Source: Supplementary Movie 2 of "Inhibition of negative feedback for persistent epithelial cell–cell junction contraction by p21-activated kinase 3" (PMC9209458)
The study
During metamorphosis, the male genitalia at the posterior end of the fly pupa rotate 360°. A surrounding epithelium, the anterior compartment of the A8 segment (A8a), moves as its cells exchange neighbours by remodelling their shared junctions. The authors film living pupae and test what p21-activated kinase 3 (Pak3) does in these cells.

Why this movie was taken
It shows A8a cells in which Pak3 is depleted by RNAi (AbdB-Gal4 driving UAS-Pak3 RNAi); a separate movie shows the control. E-cadherin, an adherens junction component, carries GFP from a knock-in (E-Cad::GFP), shown here in greyscale, so bright lines mark cell–cell junctions. The genotype also includes a nuclear marker, H2B::ECFP, which the legend does not describe as displayed. Single panel; spinning-disc confocal, each frame a maximum projection at the level of the adherens junctions. The printed clock runs from 00:00 to 43:20 (min:s), 131 frames, about 20 s apart. Scale bar 10 µm.

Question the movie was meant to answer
How do the junctions between A8a cells behave over time when Pak3 is depleted?

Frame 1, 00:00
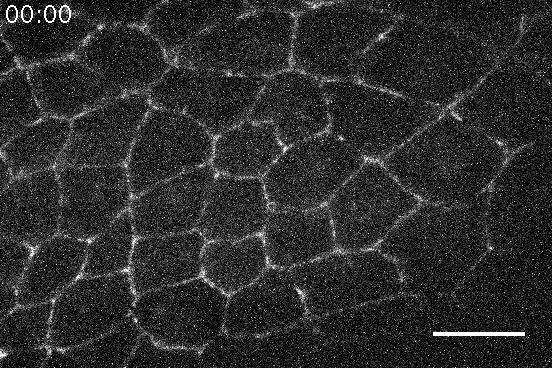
The A8a epithelium is a sheet of cells held together by adherens junctions, where E-cadherin on neighbouring cells binds across the contact and links through catenins to cortical actin and myosin. From other work, these cells move collectively around the genitalia by shrinking some junctions and growing new ones. They swap neighbours without the sheet coming apart, so each contact must be able to remodel yet remain continuous. Pak3 belongs to a kinase family that acts downstream of Rac and Cdc42 on the actin cytoskeleton, so its loss could plausibly disturb the actin that supports these junctions. The movie tests whether they stay straight, intact and able to remodel.

At the start, the Pak3-depleted cells still form a coherent polygonal sheet, so E-cadherin adhesion has not broadly collapsed. E-cadherin is uneven, though: it is concentrated at many vertices and in short stretches, and thin along other contacts. In the close-up, one oblique contact fades before reaching the next vertex, and a few borders elsewhere are bent or stepped. These could be real gaps and slack junctions, or contacts that are dim or dip out of the projected plane, especially among the larger, fainter cells on one side. One frame cannot show whether they are lasting defects or passing states.

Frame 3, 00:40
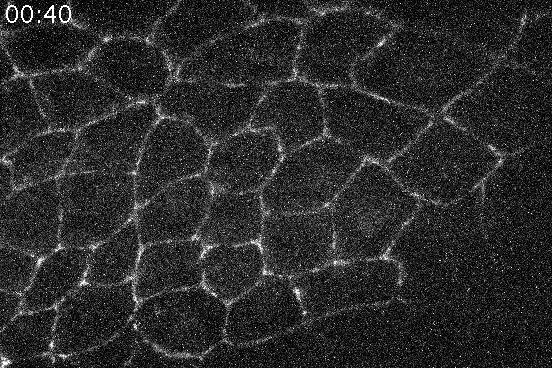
E-cadherin along individual contacts changes within tens of seconds, while the cells keep their neighbours. The oblique contact that faded before its vertex can now be followed end to end, so that gap was a passing state. Meanwhile the transverse contact just above it, nearly continuous at the start, has dimmed toward one vertex, leaving a bright stretch and an isolated spot. E-cadherin may be clustering and redistributing along the membrane, perhaps where the actin beneath it is uneven. A brief dip of the contact out of the projected plane could look the same, and probably explains the borders fading among the large cells at the sheet's dim edge.

The sheet also shifts by about a micrometre, unevenly: the rounded cell beside the faded contacts narrows slightly. That suggests local deformation as well as drift, but no neighbour exchange is completed. The hooked border of a small central cell stays bent, consistent with low line tension, though unequal pull from its neighbours could also bend it.

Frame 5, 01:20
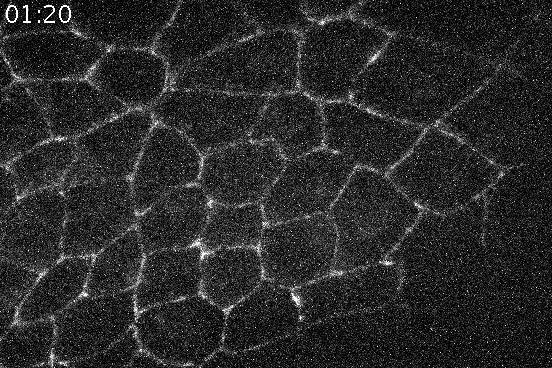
E-cadherin keeps redistributing faster than the cells rearrange. The transverse contacts above and below the small hooked cell, both patchy at 00:40, can be followed along nearly their whole length within 20–40 s. The oblique contact joining the hook region to the upper contact instead weakens progressively and is now fragmented. Recovery of the transverse contacts argues that their gaps were not ruptured adhesions. Local E-cadherin clustering or small height changes of the membrane remain possible.

The cells are also deforming unequally. The hooked cell has expanded from about 37 to 51 µm² since the start while the cell beneath it has shrunk from about 45 to 30 µm², so apical area is being traded between neighbours. The hook's sharp corner opens into a slanting border, so that bend is not fixed as it earlier seemed. Nearby, a previously straight contact now bows toward the adjoining larger cell, suggesting a pressure difference across it or low line tension, perhaps from unevenly organised junctional actin; shape alone cannot separate these. The upper rounded cell narrows further, but no neighbour exchange is completed.

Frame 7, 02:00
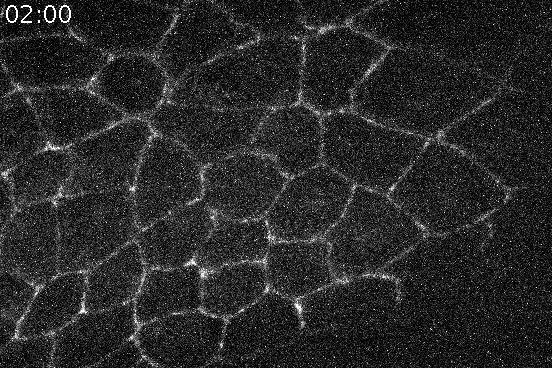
Pressure and line tension are shifting between two adjacent cells in the middle of the sheet. The upper cell extends downward and rounds up with almost no change in apical area (about 54 µm²), while the cell below shrinks towards a small square, from about 55 to 40 µm². The lower cell's outer contact, which bowed towards its larger neighbour at 01:20, is nearly straight by 01:40. By 02:00 the upper cell's formerly straight outer contact bulges instead. So the bow was a passing imbalance rather than a fixed defect. Probably the lower cell's apex contracted, perhaps through a medial actomyosin pulse, and its neighbours reshaped to fill the space. Myosin is not shown, and tilting of the cells could contribute. How much Pak3 loss softens these borders cannot be judged from this movie alone.

E-cadherin fills the gap in the upper cell's top border within 20 s, but the oblique contact above the hook region stays weak and the hook's step relaxes into an arch. Borders also fade at the sheet's dim edge, possibly by leaving the projected plane. No neighbour exchange is completed.

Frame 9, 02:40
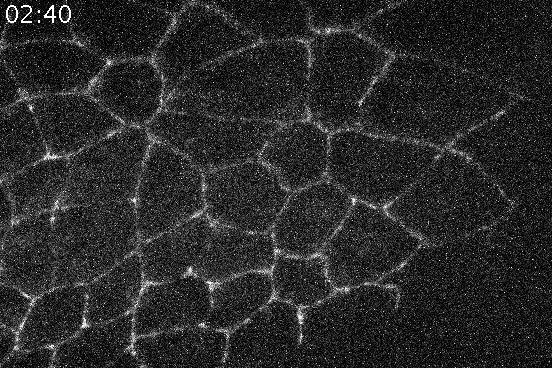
The small square cell keeps losing apical area, now for more than a minute, from about 55 µm² at 01:20 to 31 µm² at 02:40, as it narrows from side to side and the cell above sags into its upper border. Its outer contact bends inward at 02:20 and is nearly straight by 02:40. The upper cell's bulging outer contact has also straightened, so these bows last only tens of seconds. Continued apical contraction would fit, but so would compression or tilting. The former hook's arch has opened into two straighter contacts meeting at a corner, with the oblique contact traceable to it, correcting my reading that this contact simply stayed weak.

Nearby, a short contact between two close vertices has barely changed, at about 3 µm, so junction growth is not yet shown there. The upright contact above it loses E-cadherin signal, yet its lower vertex remains peaked, as if still pulled.

Toward the larger cells, a bright contact now stops short of its lower vertex in successive frames: either E-cadherin depletion or a dip out of plane.

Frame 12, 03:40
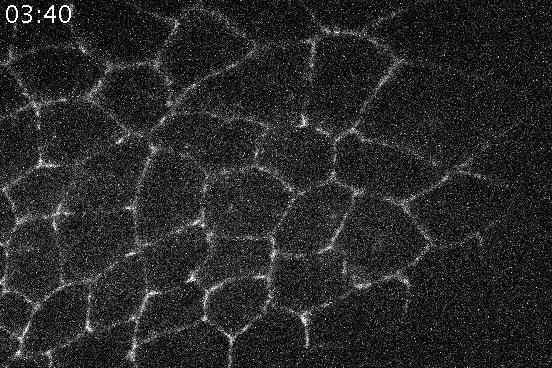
The small square cell reverses its shrinkage: its apex stays small until about 03:00, then widens until 03:40, regaining over half its area (about 31 to 50 µm²) within a minute. Losing and regaining area this fast favours a transient contraction, or compression followed by release, over sustained apical loss; an actomyosin pulse remains a guess.

As it relaxes, its outer contact moves into the neighbouring larger cell and its E-cadherin signal breaks up. A faint upright stretch is left, disconnected from the upper vertex. E-cadherin may be spread thin or fragmented as the membrane is pushed, but tilt out of the projected plane could also interrupt it. A longer record must show whether it heals. The larger cell's top contact also lengthens and thins midway, and the short contact beneath the fading upright one begins to lengthen (about 3.3 to 4.2 µm), without a completed neighbour swap.

Elsewhere, the contact that stopped short of its lower vertex at 02:40 reaches it from 03:00 onward, so that gap was transient. Conversely, the upright contact beside it now fades above a still bright, peaked vertex.

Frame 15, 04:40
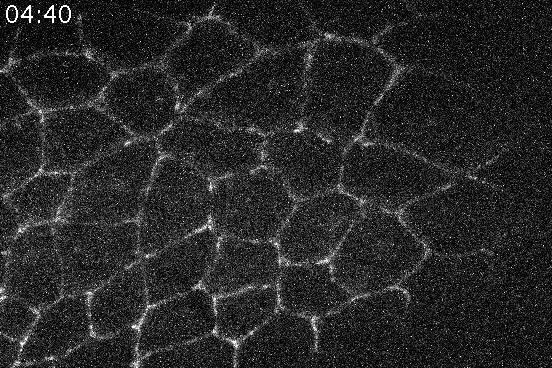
The Pak3-depleted cells repair a contact that looked broken at 03:40. The small square cell's outer contact is still cut off from its upper vertex at 04:00. It is faintly traceable to that vertex at 04:20 and joins it clearly by 04:40, as the cell shrinks again from about 52 to 37 µm². Adhesion here was therefore probably never lost: E-cadherin may have been stretched thin or tilted out of plane, then concentrated again as the membrane shortened. This second contraction makes the cell's area changes look pulsatile.

Load also shifts between two neighbours. The rounded cell on the small cell's other side loses about a fifth of its area by 04:20, while the cell above it expands by about as much; its arched upper border then straightens and gains a sharp corner. Contraction below with stretching above would fit; myosin is not shown.

The contact between the formerly hooked cell's two upper neighbours is shortening, from about 5 to 3 µm since 02:40, the first sign of junction removal. Other contacts weaken: the side and top borders of the large central cell develop gaps by 04:20 that persist, while their vertices stay bright. No neighbours have swapped. The whole sheet has been carried about 5 µm since the start, as migration or drift.

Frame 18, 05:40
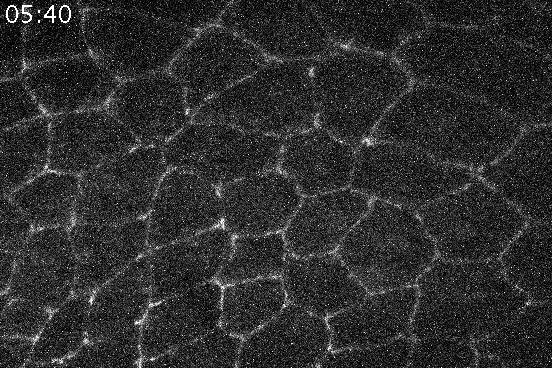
The Pak3-depleted cells at the sheet's dim edge have junctions after all: between 05:20 and 05:40, whole outlines of large cells appear there at once, and the contact that ended in a hook now runs on downward. E-cadherin could hardly assemble across so many contacts in 20 s, so the tissue tilted or the imaged plane changed, supporting the out-of-plane reading of fading there. Contacts on the opposite side dim in the same step, so new gaps there at 05:40 mean little.

Some changes precede that shift. The rounded cell beside the small square cell re-expands, from about 28 to 34 µm² by 05:20, while the cell above it shrinks from about 43 to 33 µm². The earlier trade between them has reversed within about a minute, as expected if each apex contracts and relaxes in turn. The square cell's repaired contact straightens and remains joined. The upright contact between the two large upper cells fragments from 05:00, leaving bright ends, and the central cell's side gap persists. Loss of junctional E-cadherin is possible, but so is tilt. No neighbours have swapped.

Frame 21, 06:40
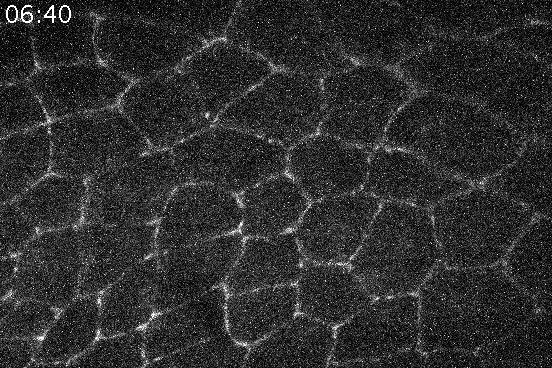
The Pak3-depleted cells refill another apparently broken junction while E-cadherin fades from one nearby. The upright contact between the two large upper cells, reduced to bright ends at 05:40, is faintly joined at 06:00 and almost continuous by 06:40, so its adhesion was probably never severed. Meanwhile the left of those cells shortens by roughly a sixth as its far vertex moves inward. The contact running up from near that vertex fades by 06:40, leaving a bright spot. Stretching, E-cadherin clustering or tilt could each explain this, and a neighbour exchange there cannot be judged until the contact reappears.

The large central cell's side gap also closes by 06:00 but thins again by 06:40, so this contact fluctuates rather than staying broken, as I had suggested. Farther toward the larger cells, a straight oblique contact bows into its smaller neighbour by 06:40, again suggesting unequal pressure or low tension. No completed neighbour swap is evident.

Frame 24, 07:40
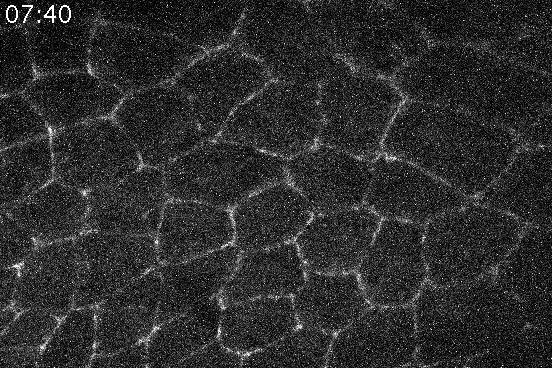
The Pak3-depleted cells are again trading apical area, this time mainly in the broad cell on the larger-cell side of the middle rounded cell. From 06:40 to 07:40 its two flanks move toward each other and it narrows by roughly a quarter, while its neighbours extend into the space. Apical contraction would explain inward movement from both sides; compression is less certain, and myosin is not shown. E-cadherin becomes clearer along its faint lower contact, but fragments partway along the bending contact with the rounded neighbour.

Nearby, the arched cell becomes box-like as an upright contact appears at its upper corner by 07:00 and its gapped side contact fills in. The arch probably concealed a faint vertex, so this need not be a neighbour exchange. The oblique contact bowed at 06:40 also straightens, confirming another passing imbalance. The refilled upright contact between the large upper cells thins again by 07:40, showing that its recovery was not lasting; tilt could contribute. No neighbour swap is evident.

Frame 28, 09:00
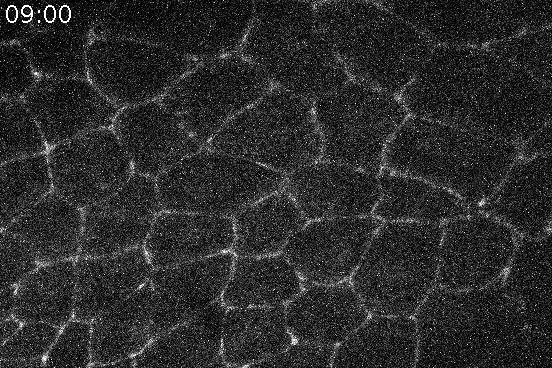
The Pak3-depleted sheet approaches neighbour exchanges at several places at once. In the middle, the contact between the formerly hooked cell's two upper neighbours, about 5.6 µm long at the start, is down to about 1.8 µm. The contact between the middle rounded cell and the flattened cell on its larger-cell side has fallen from about 6 to 1 µm, so four cells almost share a vertex there. Sustained shortening over minutes is the removal half of junction remodelling, so Pak3 loss has not blocked it. On the side away from the larger cells, two upright contacts meet a transverse contact from opposite sides, and their feet nearly align by 09:00; the lower contact is faint, so the offset is uncertain. No new junction has clearly grown.

The transverse contact's far end draws the box-like cell's flank outward into a corner, suggesting line tension along it, so Pak3 loss need not leave every junction slack.

Toward the larger cells, the flattened cell narrows by about a quarter as its inner neighbour widens. The broad cell that shrank by 07:40 fully re-expands, to about 80 µm², favouring a transient contraction or compression. E-cadherin again strengthens along the upright contact between the large upper cells.

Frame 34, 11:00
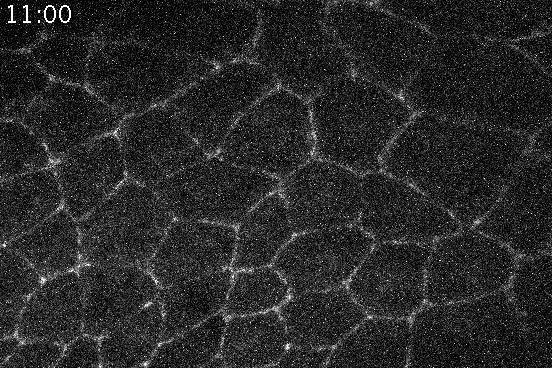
Two Pak3-depleted cells now lengthen contacts that had shrunk almost to points, but with their old partners. Toward the larger cells, the flattened cell beside the upright border expands into its neighbour, from about 41 µm² at 09:00 to about 59 µm². The top end of that border slides sideways, leaving a contact of about 2 µm with the large cell above. At its foot, the oblique contact with the middle rounded cell regrows from about 1 to 3 µm. Both pairs already shared longer contacts in the first minutes, about 3 and 6 µm, so this reverses their shortening rather than completing an exchange. The broad cell below loses roughly a quarter of its apical area by 10:20 as its top border descends; its contraction could help pull the expanding cell downward, though compression is possible.

The contact between the formerly hooked cell's two upper neighbours still shortens, to about 1.4 µm. The alignment farther from the larger cells stalls: its upright contacts remain nearly aligned, while the transverse contact loses E-cadherin from 10:20 without shortening. That weakens my inference of rising tension.

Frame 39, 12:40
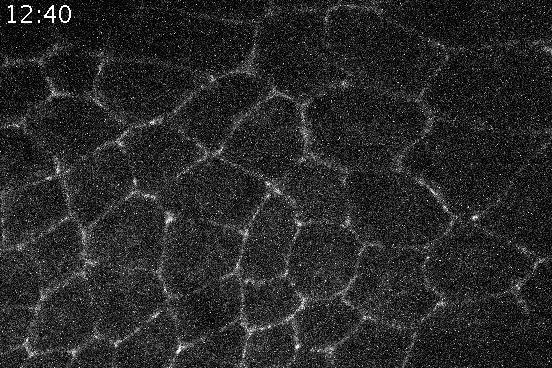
One junction shrinks to a point while another keeps regrowing. The contact between the formerly hooked cell's two upper neighbours, about 5.6 µm long at the start, is now too short to resolve, so four cells meet at one E-cadherin-rich vertex from about 12:00. Pak3-depleted cells can therefore shorten a junction almost completely; no replacement contact has formed.

The expanding cell's contact with the large cell above more than doubles, to about 4.7 µm by 12:40, its two ends moving steadily apart. It now exceeds its length at the start, but with the same partner. E-cadherin fades along it from 12:20, leaving brighter ends, so lengthening may be outpacing E-cadherin supply, though tilt remains possible. The oblique contact at the foot of the border barely lengthens.

The middle rounded cell narrows and loses up to a sixth of its area by 12:00. Its neighbour on the side away from the larger cells, the formerly hooked cell, extends into the space and becomes tall. This looks more like reshaping than apical contraction alone.

Farther that way, E-cadherin brightens at one vertex from 12:00 while the adjoining transverse contact thins beside it, consistent with clustering at the vertex. The oblique contacts above refill.

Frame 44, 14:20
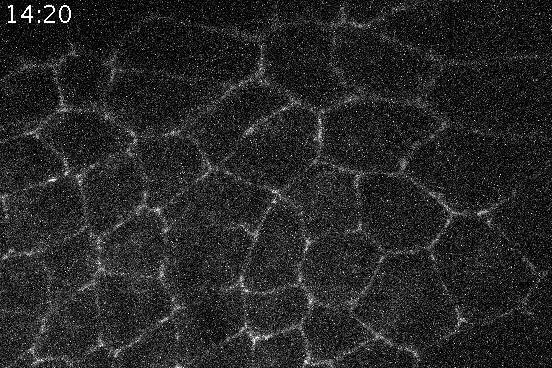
The Pak3-depleted cells now show their clearest case of an E-cadherin-marked contact breaking up. The transverse contact between the two stacked cells beside the formerly hooked cell, now tall, is nearly continuous at 13:20. By 13:40 it has lost the half farther from the tall cell, and by 14:00 only a curled stub remains on the tall cell's flank, shorter by 14:20. A curled end suggests little tension there. Above it, the expanding cell's oblique flank also opens a gap from 14:00. Earlier gaps healed, so lost adhesion is not shown, and local tilt remains possible.

Other contacts refill meanwhile, so a general focus loss is unlikely. E-cadherin bridges the gap beside the isolated bright spot near the larger cells by 13:20, and that short contact lengthens. The gapped corner near the former hook also joins up.

The four-way vertex at the tall cell's top stays unresolved, and the expanding cell's short upper contact has stopped lengthening. Farther from the larger cells, the alignment that stalled at 11:00 is resolving: the feet of its two upright contacts are now offset along a contact of about 2 µm, longer than the 1 µm or so there at 11:00, so the Pak3-depleted cells can grow junction from a near four-way point.

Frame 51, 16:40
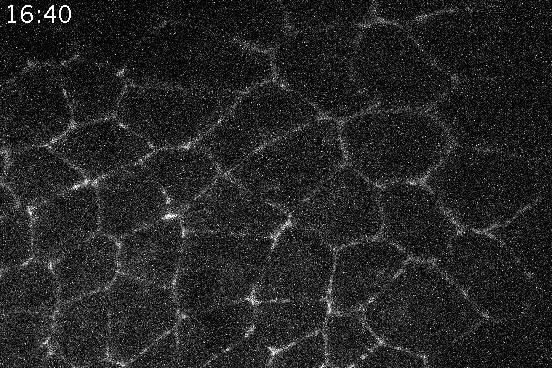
A Pak3-depleted junction shortens strongly while E-cadherin concentrates on it. The contact between the upper stacked cell and the tall cell falls from about 5 µm at 14:20 to about 2 µm at 16:40 and becomes a thick, E-cadherin-rich piece on the tall cell's upper flank. This looks like the removal phase of a neighbour exchange that would let the lower stacked cell reach the cell opposite. Crowding of E-cadherin into a shrinking membrane could thicken it.

The contact I called the clearest break reconnects within 20 s, so it was a transient loss of signal rather than lasting loss of adhesion. By 14:40 faint E-cadherin links the curled stub across the two stacked cells, and from 15:00 it forms a thin, straight line that persists. The curl was therefore not good evidence of lasting slack.

The tall cell meanwhile becomes broader and shorter, from about 6 by 9 to 8 by 7.5 µm. Its arched upper shoulder straightens by about 16:00, and the bulging flank of the neighbour toward the larger cells flattens. From 16:20, E-cadherin thins along the rest of the tall cell's stacked-cell flank, between the thick piece and a bright vertex below. Its lower border also loses signal; stretching or local tilt could explain both. No neighbour swap is completed.

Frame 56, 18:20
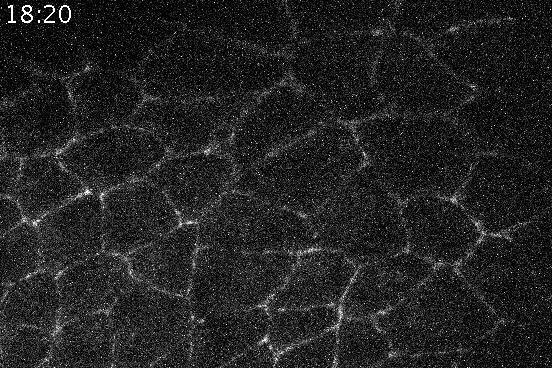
A junction that had shrunk to a point regrows between its original owners, so a neighbour exchange is abandoned. The four cells at the tall cell's top had shared one vertex since about 12:00. From 17:00 the upper of the two stacked cells and the cell across from it separate the other two corners again, and their faint contact reaches about 3.5 µm by 18:20. They had shared about 5.6 µm at the start. The shortened E-cadherin-rich contact beside it stays at about 2 µm, swinging from oblique to nearly transverse as the tall cell's top descends by about a fifth. Apical contraction could help pull it down, but compression is possible.

Beside the isolated bright spot, four cells do make a small swap. The cell above and the upper stacked cell, which shared a contact of about 1 µm, meet at a point around 17:00. Their two flanking neighbours then share about 2 µm by 18:20. This new contact carries little E-cadherin.

Farther from the larger cells, the contact growing from the old four-way point reaches about 4 µm. Toward the larger cells, the big rounded cell's borders fade abruptly at 18:00, while a neighbour's lower flank brightens; local tilt is a likely contributor.

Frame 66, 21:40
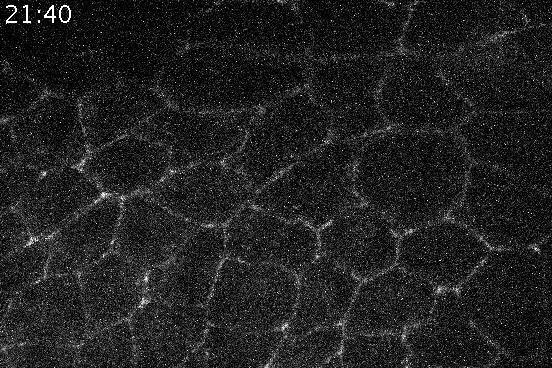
The Pak3-depleted cells give up a second shortening. The thick E-cadherin-rich contact on the tall cell's top, about 2 µm long at 18:20, lengthens again to 3–4 µm by 20:40, and its E-cadherin thins out as it does so. The lower stacked cell therefore never reaches the cell opposite. The upper stacked cell's regrown contact with that opposite cell is hard to resolve at 19:20, but E-cadherin marks a clear upright border by 20:40 that persists at 21:40, at about 3 µm. Meanwhile the opposite neighbour loses about a third of its apical area and becomes compact, while the lower stacked cell's flank bulges into the tall cell. This again suggests local contraction and a shift in pressure, though myosin is not shown.

The small swap beside the isolated bright spot holds: its new contact stays near 2 µm but is poor in E-cadherin between brighter ends.

Away from the larger cells, a triangular cell's lower border loses E-cadherin by 19:00 and barely recovers, while its short adjoining contact lengthens. E-cadherin concentrates at both ends of that contact by 20:40, then becomes more even. Clustering at vertices is possible, but the area turns hazy at 19:20, so tilt may contribute. The oblique border above partly refills, arguing against lasting rupture there.

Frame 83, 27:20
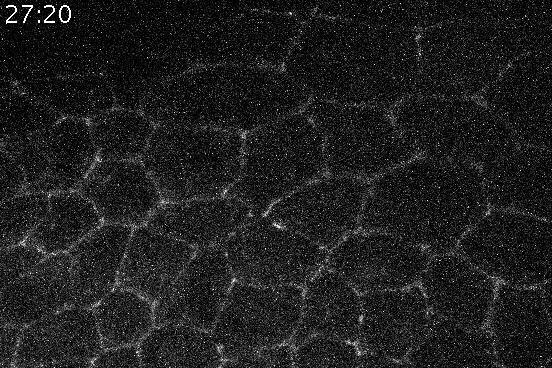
The small neighbour swap completed around 18:00 is coming undone. Where a pointed corner met the swapped contact, the corner separates from 25:20 into bright E-cadherin ends that are still apart at 27:20. The contact between the two flanking cells shortens from about 2 to below 1 µm as the original pair approach each other again across the gap. A contact with little E-cadherin may be too weak to hold the new arrangement, but tilt could also hide the vertex, and no hole in the tissue is shown.

The cells also lose and rebuild E-cadherin signal along a whole contact over minutes. Below the rounded cell on the side away from the larger cells, the upright contact is nearly gone at 23:40. Only bright ends and a faint link remain until 26:20, then a straight, continuous line returns by 27:20. Adhesion was therefore probably reduced or out of plane, not lost. The cell beneath loses about a third of its apical area and rounds up by 23:40–24:40, with E-cadherin concentrated along its top, so local contraction may have strained that contact.

The upper stacked cell's regrown upright border shortens to about 2 µm by 24:40 and stays there, so its recovery is only partial. Its contact with the formerly tall cell lengthens to about 5 µm by 24:40, then shortens again.

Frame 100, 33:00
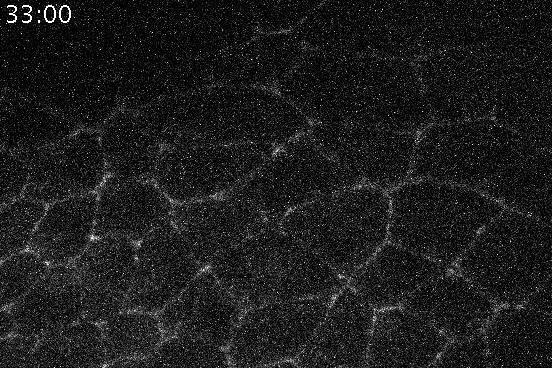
The Pak3-depleted cells restore an old arrangement at one vertex while another contact shrinks to a point. The bright ends that replaced the pointed corner at 27:20 draw together by 29:20 and meet around 30:00–31:00, leaving the original pair with a contact of about 1 µm, so the small swap has reversed. Adhesion there was not lastingly broken. By 33:00, however, one cell's lower border near the rounded cell has faded, leaving a hooked end. Toward the larger cells, the contact between the expanding cell and the large cell above, about 5.5 µm at 18:20, falls from under 3 µm to almost nothing by 33:00, so four cells again nearly share a vertex. The upper stacked cell's upright border also shortens, to about 1 µm.

The rebuilt upright contact did not stay repaired: it detaches at its top by 30:00, shrinks to an isolated spot by 31:00, partly returns at 32:00, then fades again. Beside it, a vertex loses its visible upper contacts by 29:20 but stays bright, and its lower arms straighten into a sharp peak, so it probably still bears tension. E-cadherin may cluster at such points, though the sheet's shift and haze could hide dim contacts.

Toward the larger cells, a gapped upper border and upright flank fill in.

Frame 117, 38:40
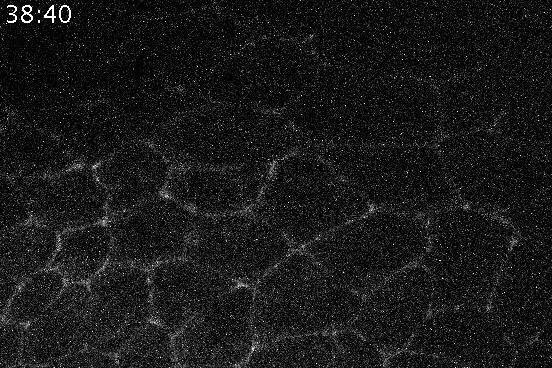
A contact that had shrunk to a point regrows between the same two cells, another abandoned exchange. Toward the larger cells, the expanding cell's contact with the large cell above lengthens from almost nothing at 33:00 to about 7 µm by 37:00 and stays long. A nearby short upper contact also more than doubles. The upper stacked cell's upright border, about 1 µm at 33:00, is near 4 µm at 38:40. So growth remains vigorous, but it again rebuilds old contacts rather than swapping partners.

The cells also repair several junctions together. Beneath the rounded cell, the upright contact reduced to a spot at 33:00 is partly restored by 34:00, forms a line by 35:00, and remains traceable to its lower vertex at 38:40. The hooked end links to the bright peaked vertex from 34:00–35:00, and their contact then pulls into a long, straight line. That suggests E-cadherin still couples these cells under tension; the vertex's missing upper contacts were dim or out of plane, not lost.

The hooked cell's lower border returns only faintly, leaving a stub by 38:40, while the peak's left arm fades as its right arm swings upright. After 36:40, a gently sloping border farther up sags into a deep cup as the cell above bulges downward, probably through unequal pressure or low line tension.

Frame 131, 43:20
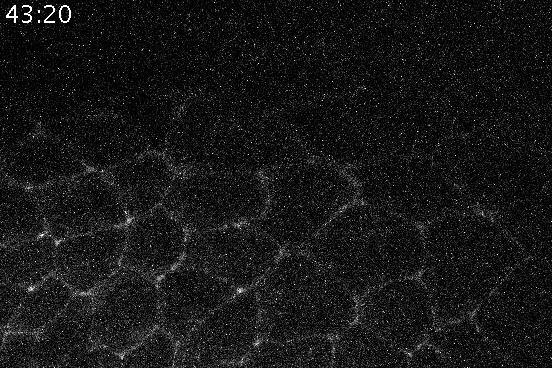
The Pak3-depleted cells undo the deep cup seen at 38:40. The bulging cell's lower border rises and flattens by about 41:00, leaving the cell box-shaped, so the sag was a passing imbalance of pressure or tension. The rounded cell beside it narrows and loses about a third of its apical area, while its neighbour farther from the larger cells widens, another apical area trade; contraction or compression could drive it.

E-cadherin rebuilds along the narrowing cell's opposite flank, from a diffuse smudge to a continuous curved line by 42:40. Shortening could concentrate it there, though a height change could also contribute. Toward the larger cells, a flank with a loose lower end joins its vertex by 41:00 and stays joined, while the contact that regrew to about 7 µm shortens again to about 4.5 µm. By 43:20, however, the widened cell's far flank is nearly invisible between bright vertices, and its healing is not recorded.

Over 43 minutes the sheet was carried about 18 µm, by migration, drift or both, while its junctions bent and lost E-cadherin signal, many recovering without a visible tear. Several contacts shrank almost to a point and then regrew between the same cells, and the one small swap that could be followed reversed. Junctions therefore shorten and grow here, but few exchanges are carried through and kept.

